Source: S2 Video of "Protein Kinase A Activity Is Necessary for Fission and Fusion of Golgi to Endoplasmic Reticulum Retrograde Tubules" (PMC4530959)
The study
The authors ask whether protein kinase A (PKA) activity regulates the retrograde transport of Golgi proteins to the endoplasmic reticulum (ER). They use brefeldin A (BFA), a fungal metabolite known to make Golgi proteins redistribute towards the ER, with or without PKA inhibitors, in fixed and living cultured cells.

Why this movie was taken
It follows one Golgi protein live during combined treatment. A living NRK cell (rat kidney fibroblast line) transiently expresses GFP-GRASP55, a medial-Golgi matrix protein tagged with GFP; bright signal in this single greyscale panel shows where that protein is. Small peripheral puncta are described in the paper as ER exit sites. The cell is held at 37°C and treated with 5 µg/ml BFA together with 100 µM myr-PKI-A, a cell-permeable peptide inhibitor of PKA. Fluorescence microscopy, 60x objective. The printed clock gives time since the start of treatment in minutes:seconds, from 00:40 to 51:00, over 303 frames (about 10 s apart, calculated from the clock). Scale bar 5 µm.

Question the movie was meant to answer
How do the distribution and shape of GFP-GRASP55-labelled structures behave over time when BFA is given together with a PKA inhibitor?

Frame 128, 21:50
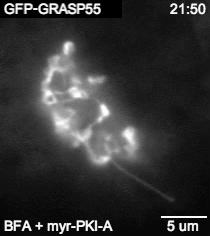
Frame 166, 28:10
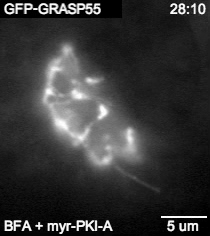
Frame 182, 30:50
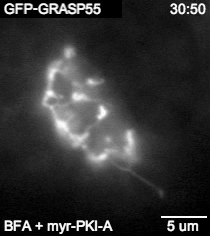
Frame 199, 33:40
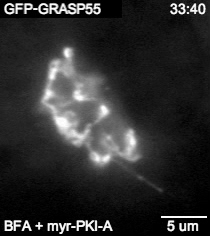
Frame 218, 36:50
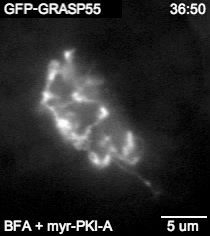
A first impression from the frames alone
A BFA-era Golgi tubule stays out for about 30 minutes without visibly draining GRASP55 from the ribbon. Seen: the tubule extends at 20:40-21:20 and remains to 51:00, while the ribbon keeps its bright nodes and no abrupt signal loss, peripheral gain or diffuse rise follows. Known: in BFA alone, Golgi tubules usually precede rapid fusion with the ER, and in the paper's BFA-only cell (S1 Video) the bright Golgi was largely gone by 09:25. Inference: with PKA presumably inhibited, tubule extension is rare but possible, and a later step (docking, fusion or membrane flow into the tubule) may also be limiting. GRASP55 is a matrix protein, so enzymes or lipid could still have drained unseen.

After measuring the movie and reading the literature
Blocked Golgi tubule persists thirty minutes, as published
In one cell given brefeldin A plus a protein kinase A inhibitor, a thin Golgi tubule grows out at about 21 minutes and stays for half an hour while the Golgi keeps its bright labelled shape, which the source paper itself shows and explains.

In cells given brefeldin A alone the Golgi sends out tubules and empties within minutes. Here a protein kinase A inhibitor was added too, and the first reader noticed that one tubule came out late and stayed, without the Golgi visibly draining.

The drain half must be stated first, because it is the weaker. Frames appear individually stretched to full brightness, so absolute loss cannot be measured. Haze around the ribbon rose modestly after the tubule appeared (0.123 to 0.164 of ribbon signal), then fell to 0.086 by the end. Blurrier frames carry more haze, but focus does not explain all of it. The same ring measure failed late in the brefeldin-only movie, so it cannot prove absence. What can be said is that the parent loop shows no abrupt loss, and that a redistribution as large as in brefeldin alone, where cytoplasm relative to Golgi rose from 0.34 to 0.49, did not occur.

The tubule half is firm, for one tubule in one cell. After a failed probe at 20:10 it reaches about 8.5 µm by 21:20-21:40, is traced in 180 of 180 frames from 21:10 to 51:00 and none before, and settles near 6 µm. A swelling forms at about 32 min and ends as a bright tip.

Tubules persist in all three other inhibitor movies opened, though the longest lasts 15 min. They do not with brefeldin alone or after inhibitor withdrawal.

The best explanation is that tubules form but cannot detach or fuse. This movie does not test cause or step: it has no ER marker, enzyme or bleaching. The paper does. Figure 6A is this very cell with these times, and its text says tubules finally stay steady because a final step is blocked. Washout cuts the tubules, and re-adding inhibitor leaves the pieces unfused. Mannosidase II stays in Golgi and tubules, which weakens the reader's worry that enzymes left unseen. One tip meets an ER exit site in a fixed cell. Tubulation is not rare: about a quarter of peptide-treated cells have it, so that part of the reading is wrong.

New here are only a length trace and the path of one swelling, whose conversion to a tip the paper already describes. Docking versus fusion, a small leak, and kinases other than PKA remain open. The finding is real but already published in its source.

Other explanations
1. Tubule fused and enzymes drained while GRASP55 stayed. Seen against: GalT-YFP stays in Golgi and tubule in 1 of 1 movie, for under 3 min; Man-II lies in Golgi and tubules in fixed cells at 60 min (Fig 1E), block in about 80% of cells. Lipid untested. About 5%. 
2. Slow partial leak of GRASP55. For: transient haze rise and falling ribbon area. Against: haze reverses, tracks blur, ribbon area was falling before the tubule. Small leak not excluded, about 15%. 
3. Docking, not fusion, is limiting. For this tubule untested. Fig 4C shows one tip at an exit site, which fits arrival without completion but not which step fails. About 25% as contributor. 
4. Off-target kinase effect: several inhibitors and a PKA activator argue against, no genetic test. About 20%. 
5. Display scaling hides a large drain: about 5%; S1 shows large redistribution is visible under similar scaling. 
6. Successive tubules mistaken for one: 180 of 180 frames, 10 s apart, gradual motion. About 3%. 
7. Overexpression: paper says endogenous proteins look the same (data not shown); endogenous GRASP55 tubules with dilated tips are in S6 Fig. About 3%.

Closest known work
Nearest opened: PMC4530959 (the source): same cell, tubule, times and explanation. Left as new: only the length trace, within-frame ratios and timing of the swelling. PMC4077589 (opened at BFA passages): TMEM115 knockdown or overexpression delays BFA-induced GalT-GFP redistribution in HeLa; same kind of delay, different perturbation, no long-lived tubule followed in the passages read. PMC4213061 (search opening only): PLD2 and tubule formation at 15°C, BFA tubules unaffected. HeLa H-89 plus BFA block (ref 34) is known here only through the source; not opened.

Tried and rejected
First tracer with fixed base lost the tubule in many later frames; replaced and checked by kymograph. Absolute intensity rejected because of display stretch. Ring haze ratio found a transient rise in the main movie and failed late in S1, so it is not used as evidence of 'no drain'. No near-identical neighbouring frames. 'Rare but possible' tubulation rejected as a general claim; this cell also makes other short protrusions. The refuter 'tubules without BFA or the inhibitor' must be split: S7D has inhibitor without BFA and fits a PKA effect; neither drug is a different test.

